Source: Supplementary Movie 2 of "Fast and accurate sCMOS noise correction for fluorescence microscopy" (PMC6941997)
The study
The authors present ACsN, an algorithm intended to correct noise from sCMOS cameras. It combines camera calibration, noise estimation and sparse filtering that uses similar patches within a frame and in neighbouring frames. They test it on several kinds of microscopy and sample.

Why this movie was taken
It is a live-cell test in wide-field fluorescence microscopy. Live human embryonic kidney (HEK 293) cells were treated with MitoTracker Green (100 nM, 30 min) to label mitochondria; no other treatment is described. The same recording is shown twice: left, "Raw"; right, "ACsN", after processing. The dark-red-to-yellow-white colours are a display scale for intensity, not the dye's colour. There are 100 frames at 50 Hz (20 ms exposure), and the printed clock runs from 0 to 1980 ms. The scale bar is labelled 4 µm in the frames, although the supplementary legend says 5 µm. Movies 1 and 2 have the same legend, so how they differ is not stated.

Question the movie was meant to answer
What do the labelled mitochondria look like and do over about 2 s, and how do the raw and processed versions compare?

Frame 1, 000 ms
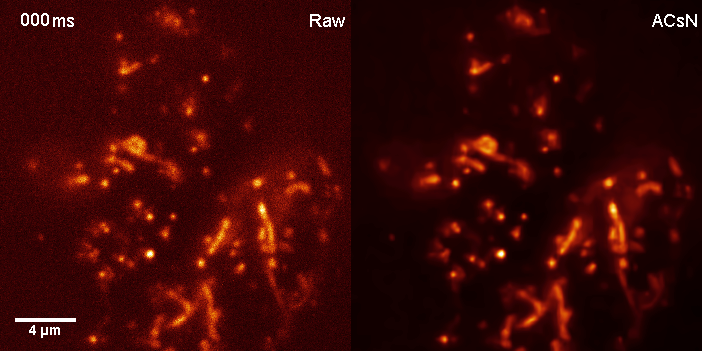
The system is the mitochondrial population of living HEK 293 cells. Mitochondria make ATP across their folded inner membrane, and in mammalian cells they are remodelled by fission (Drp1) and fusion (mitofusins, OPA1) while kinesin and dynein carry them along microtubules. MitoTracker Green accumulates in mitochondria and binds their proteins, so it reports where mitochondrial mass lies but is a poor gauge of moment-to-moment membrane potential. Two seconds at 50 Hz can catch jitter, bending and short motor-driven runs; a complete fission or fusion event would be a lucky catch.

At the start the population is mixed. Some mitochondria are rods or tubules, including a rod roughly 2.5 µm long and a longer neighbour whose thick part leads through a bright bead into a slender tail, about 7 µm in all if these are one organelle. Many others appear as separate dots. The dots may be short, fragmented mitochondria, but tubules passing steeply through the focal plane would look the same, so they don't establish stress. One mitochondrion has a rounded end a little over 1 µm across with a dimmer centre and a tail, probably a curled or locally swollen tubule. Diffuse glow around some tubules probably comes from mitochondria above or below focus. The main structures appear in both versions, so I'll trust faint links in the processed one only where the raw data support them.

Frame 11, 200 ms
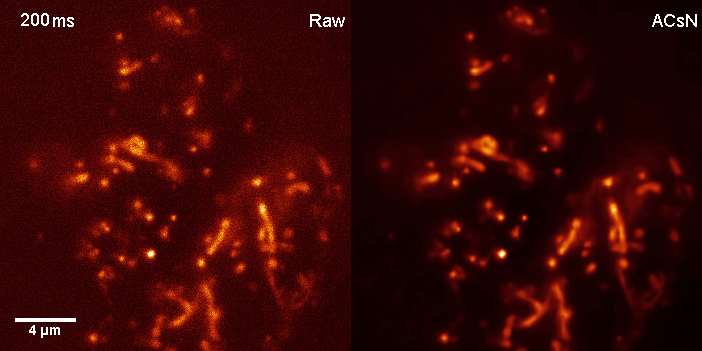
Two mitochondria are moving while most of the population holds its place. In the upper part of the field, a small, round mitochondrion shifts about 0.3 µm sideways in 200 ms, mostly in small steps in the same direction, and its signal falls to roughly half. Just below its partner, the brightest part of a diffuse cluster also shifts about 0.3 µm, in the opposite direction. Raw and processed versions agree on both. Each averages about 1.5 µm/s, within reach of microtubule motors: dynein-dynactin complexes in living HeLa cells average about 1.2 µm/s (PMC13016606). A kinesin or dynein run could explain this, but so could a brief jostle on a loose tether, and tracks this short can't decide. In the cluster, a change in how blurred neighbours overlap is also possible. The round one's dimming probably means it is slipping out of focus, since its neighbours don't fade with it.

The long rods, the branched tubules and the tailed mitochondrion keep their shapes and positions, and the two movers go opposite ways, so this is not a shift of the whole cell or stage. Longer mitochondria are probably held by drag and cytoskeletal attachments. No mitochondrion visibly divides or fuses.

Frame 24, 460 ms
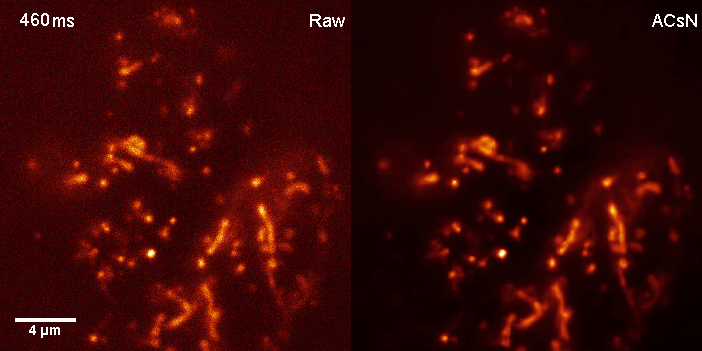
Most of the mitochondrial population holds position while a few small members keep moving, each its own way. The fast upper mitochondrion has not stopped: it turns toward its larger partner and shifts another 0.15 µm or so over 260 ms, still dim, and the gap closes from about 2.3 to 2.1 µm. Its speed has fallen by more than half and its heading has changed, which weakens the case for one sustained microtubule run; a pause, a change of track or release onto a tether would all fit. In the faint cluster below its partner, the bright member goes on outward by about 0.2 µm, so its shift before 200 ms was not a passing flicker. At the right side of the scattered dots left of the short rod, a small mitochondrion moves about 0.2 µm toward its dimmer neighbour. One faint mitochondrion in the upper right part of the cell group drifts about 0.15 µm, slow enough for thermal motion on a loose tether.

The branched tubules and long, slender mitochondrion keep their outlines, consistent with anchoring and drag. The rounded, tailed mitochondrion's dimmer centre is slightly less distinct in both versions; a small tilt or focal change could do that, so it needn't mean the curl is closing. Fine beads along the short rod at 460 ms appear only in the processed version, so I don't read them as constrictions. No fission or fusion is evident.

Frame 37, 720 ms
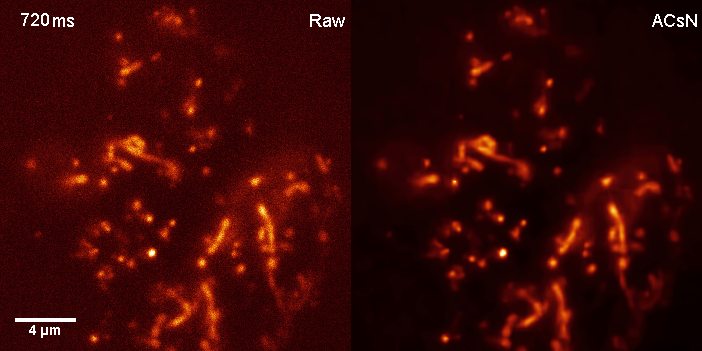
The mitochondria continue to make small, independent adjustments while the network stays in place. The upper mitochondrion that moved first shifts about 0.2 µm toward its partner, mostly by 600 ms, then stays there through 720 ms. Raw and processed versions agree. A step followed by a stop suits a brief motor pull or a shift on a tether, but so short a move can't separate the two, and the pair remains about 1.9 µm apart, so this is not fusion. The bright member of the faint cluster below moves outward by another 0.2 µm. It has now kept roughly one heading since 000 ms, which fits transport or a steady pull better than jostling about a fixed point.

At the right edge, a short mitochondrion now looks forked. A small dot first shows faintly on its outer flank by about 560 to 600 ms and brightens there with little movement, in both versions. Brightening in place suits a separate neighbour rising into focus better than a new branch growing out. The slender tail of the long mitochondrion stays within about 0.03 µm of its earlier line, so it is not visibly bending. The short rod's beads have gone, strengthening the case against constrictions.

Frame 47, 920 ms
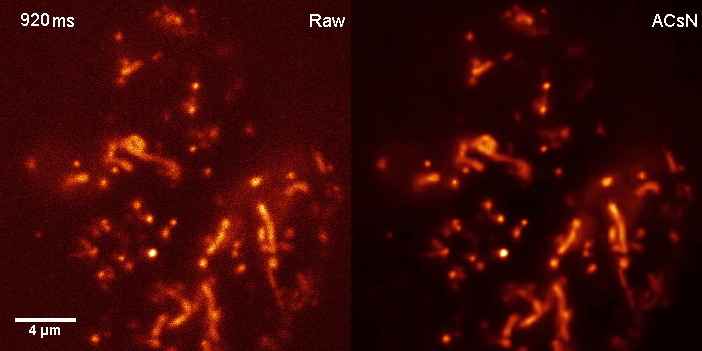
The mitochondria keep making small local adjustments within a network that otherwise holds still. In the upper part of the field, the small moving mitochondrion shifts roughly 0.3 µm toward its larger partner, in small steps spread across the interval, while the partner barely moves. It also regains the brightness it had at 000 ms, so it has probably come back into focus and its earlier dimming was not a loss of dye. Raw and processed versions agree. The two stay distinct, about 1.6 µm apart, so this is an approach and not a fusion. A brief motor pull or recoil on a tether could produce it, and the path is too short to tell which.

At the right edge, the fork resolves into two mitochondria. The small dot slides about 0.4 µm down the rod's flank and by 920 ms sits beside its lower end, while the rod stays whole. A branch would not slide along its parent, so a separate mitochondrion passing by is the better reading, though a bud leaving the rod can't be fully excluded. At about 2 µm/s on average it could be a motor run or a push from moving cytoskeleton. The long mitochondrion's slender tail and thick part stay in place. The rounded mitochondrion still has its dimmer centre, and no division is evident.

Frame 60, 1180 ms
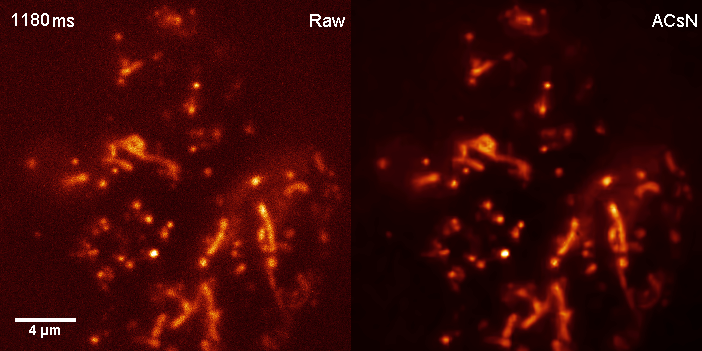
The mitochondria remain mostly anchored, while a few small ones shift independently. Among the scattered dots left of the short rod, the small mitochondrion that has been nearing its dimmer neighbour drifts about 0.25 µm, gradually and in nearly one direction, bringing the gap to about 0.7 µm; raw and processed versions agree. A slow motor pull, a flexing microtubule or diffusion on a tether could each do this. Their closing gap is no evidence of fusion, since two peaks remain.

The upper pair still sits about 1.6 µm apart, so its approach has stalled, which fits a brief pull or recoil better than sustained transport. Just below it, the faint cluster now resolves into distinct dots because its bright member has moved on outward by another 0.25 µm. Since 000 ms that member has gone about 1.1 µm with little wandering, at roughly 0.9 µm/s, so directed motion is the likeliest reading. Whether it was once joined to the others can't be told, because no parent tubule was clearly visible in the early blur.

At the right edge, the small dot leaves the rod's lower end and moves another 0.4 µm or so, clearly apart from it. The long and branched mitochondria hold their outlines. The long one and its small side companion seem linked in the processed version, but wide-field resolution cannot distinguish contact from joined membranes.

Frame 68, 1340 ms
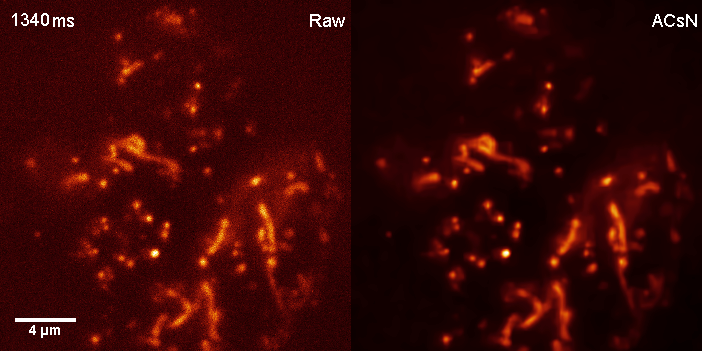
A few small mitochondria keep shifting while the thicker and slender ones stay anchored. Among the scattered dots left of the short rod, the small mitochondrion moves about 0.25 µm in 160 ms, near 1.5 µm/s and fastest around 1300 to 1320 ms. Most of that carries it sideways around its dimmer neighbour, so their gap narrows by only 0.1 µm, to about 0.6 µm. Raw and processed versions agree. The straight approach seen before 1180 ms is turning into a swing. A motor pull on a mitochondrion caught on a tether would look like this, as would a microtubule flexing under it. The two still appear as separate peaks, so there is no evidence of fusion.

At the right edge, the small dot slows, moving about 0.15 to 0.2 µm farther from the rod toward a faint group of neighbours.

Near the long mitochondrion's tail, a thin hooked mitochondrion is a continuous curve in the raw data as it has been throughout; its patchiness in single frames is camera noise, so it doesn't suggest division. The long mitochondrion beside it, including its tail, holds its place within 0.1 µm. The upper pair remains about 1.6 µm apart, still stalled, and the outward-moving member of the faint cluster has slowed almost to a stop.

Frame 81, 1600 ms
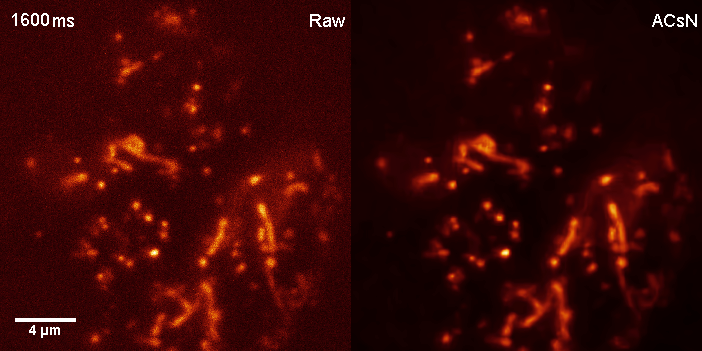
Small mitochondria keep shifting in short moves while the longer ones hold position. The swinging mitochondrion at the right side of the dot cluster goes on inward by about 0.15 µm, mostly by 1500 ms, then pauses. It stays roughly 0.65 to 0.75 µm from its dimmer neighbour as it turns, as though the two were linked, or parts of one short tubule, though a chance path around the neighbour would look the same.

In the upper right part of the cell group, a faint, small mitochondrion drifts about 0.2 µm toward the lower left over 260 ms. At about 0.8 µm/s on average, this could be a brief motor pull or a nudge from moving cytoskeleton, and loose-tether diffusion also remains possible. At the right edge, the small dot nears its faint neighbours and fades, and the rod it passed loses about a third of its signal in both versions. Most of the population does not fade this much, so these two are probably leaving focus together as that part of the cell tilts or shifts in depth.

The thin, hooked mitochondrion beside the long mitochondrion's tail stays a continuous curve, slightly dimmer than before. Its lower end lies close to the tail, but this view cannot tell overlap from a join. The upper pair may have closed by 0.1 µm but stays distinct. The branched and rounded, tailed mitochondria keep their outlines, and no division or fusion is evident.

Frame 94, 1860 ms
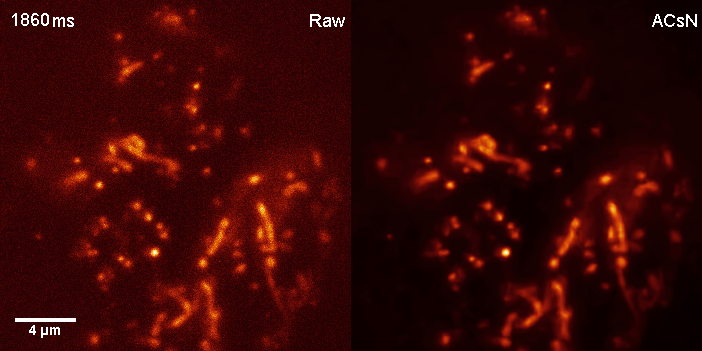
One small mitochondrion is travelling rather than rocking in place. At the right side of the dot cluster, the upper member of a close pair stays almost still until about 1680 ms, then moves about 0.3 µm toward the cluster's centre by 1860 ms, nearly 2 µm/s, without turning back. The lower one barely moves, and the two keep about 0.65 to 0.7 µm apart, so the upper one swings around it by some 30 degrees. Raw and processed versions agree. A pause followed by a quick one-way move suits a motor pull or a sliding or flexing microtubule better than thermal jostling, while the steady separation suggests that the lower mitochondrion acts as a pivot. The pair could be a single short tubule swinging about one end, or two tethered neighbours; the dip in signal between them and wide-field blur don't separate these.

The hooked mitochondrion beside the long mitochondrion's tail stays a continuous, faint curve in the raw data, with no sign of division. The rod at the right edge remains dim, as expected if it is still out of focus. The upper pair has not merged, and the long rods and branched tubules hold their outlines, so the network still looks anchored, with no visible fission or fusion.

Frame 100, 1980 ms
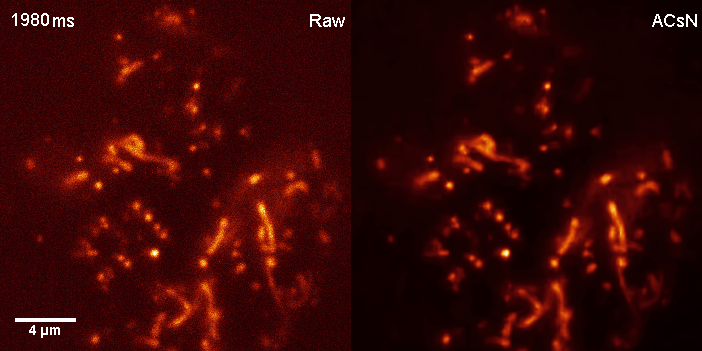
Most mitochondria barely change over the last 120 ms, which fits a network held by cytoskeletal attachments and drag. The upper member of the pair at the dot cluster's edge is still going: it moves nearly 0.2 µm farther inward, about 1.5 µm/s, in the same direction as before 1860 ms and at the same distance of about 0.7 µm from its partner. That continued swing strengthens the case for a pull or a moving microtubule over random jostling, but whether one tubule is pivoting or two neighbours are moving stays open. A small mitochondrion beside the slanted one at the left creeps a little over 0.15 µm in both versions. It has shifted back and forth by similar amounts before, so thermal jostling on a tether is enough.

The hooked mitochondrion is still a continuous faint curve. Fine texture along the short rod comes and goes between frames in the processed version only, so it isn't evidence of constriction.

Across the two seconds, a few small mitochondria travel about a micrometre while most jitter and the long ones stay in place. I see no convincing fission or fusion, as expected for so short a recording. Directed movement is likely for those few, but the track or motor behind it is not shown.

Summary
Mitochondria in living HEK 293 cells supply ATP and are positioned by cytoskeletal tracks, motors and tethers. MitoTracker Green shows where they lie, not how energised they are. From 000 to 1980 ms, long and branched mitochondria stayed in place, probably held by drag and attachments; even the long one's slender tail moved less than 0.1 µm. A thin hooked mitochondrion stayed a continuous curve.

A few small mitochondria travelled much farther, in different directions, so whole-cell or stage drift isn't the cause. The upper one moved fastest by 200 ms, dimmed, turned toward its partner and brightened again; their gap fell from about 2.4 to 1.6 µm by 920 ms, then changed little. The bright member of the faint cluster below moved about 1.1 µm outward by roughly 1200 ms and then nearly stopped. At the right edge, a dot brightened beside a rod, slid along its flank and left it, about 1 µm between 720 and 1340 ms. At the dot cluster's edge, a small mitochondrion went about 1.2 µm: straight toward its neighbour until 1180 ms, then around it, with a pause between about 1500 and 1680 ms. I saw no convincing fission or fusion.

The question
Partly answered. The labelled mitochondria are a mixture of rods, branched tubules and dots, and over 2 s they mostly hold position while a few small ones travel; 000, 1180 and 1980 ms show this clearly. The main structures and movements agree in both versions, with isolated dots lying typically within 0.02 to 0.03 µm of each other. The processed version cuts background flicker about eightfold on the displayed scale, making faint mitochondria such as the hook easier to follow. It does not establish fidelity: beads along the short rod at 460 ms appeared only after processing, and no independent reference is shown. Blur from out-of-focus mitochondria remains, so joins and overlaps stay unresolved. Two seconds is too short to judge remodelling or long-range transport.

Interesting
The mitochondrion at the dot cluster averaged about 0.6 µm/s, with bursts above 1.5 µm/s. From about 1340 ms it swung through roughly 50 degrees at a nearly constant 0.6 to 0.75 µm from its neighbour. This could be a motor pull on a tethered mitochondrion or one short tubule pivoting. I'm confident in the path, which tracks from frame to frame in both versions, but not in the cause. Label microtubules, track for a minute, and compare with nocodazole or kinesin and dynein inhibition.

The rounded, tailed mitochondrion still has a dimmer centre at 1980 ms. It could be a loop or a swelling; in other cells, depolarised mitochondria that look ring-shaped proved to be indented spheroids (PMC5762872). I'm fairly confident it is rounded, but not that it is a ring. Three-dimensional super-resolution with matrix and outer-membrane markers, plus TMRM for membrane potential, would help.

The right-edge dot and the moving cluster member could each be mistaken for fission. The dot brightened in place beside an intact rod before it moved, so a neighbour coming into focus is likelier; the cluster was too blurred at 000 ms to show whether its members were joined. Confidence in fission is low for both. Fast volumetric imaging with fluorescent Drp1 and a matrix photoactivation test could distinguish these.

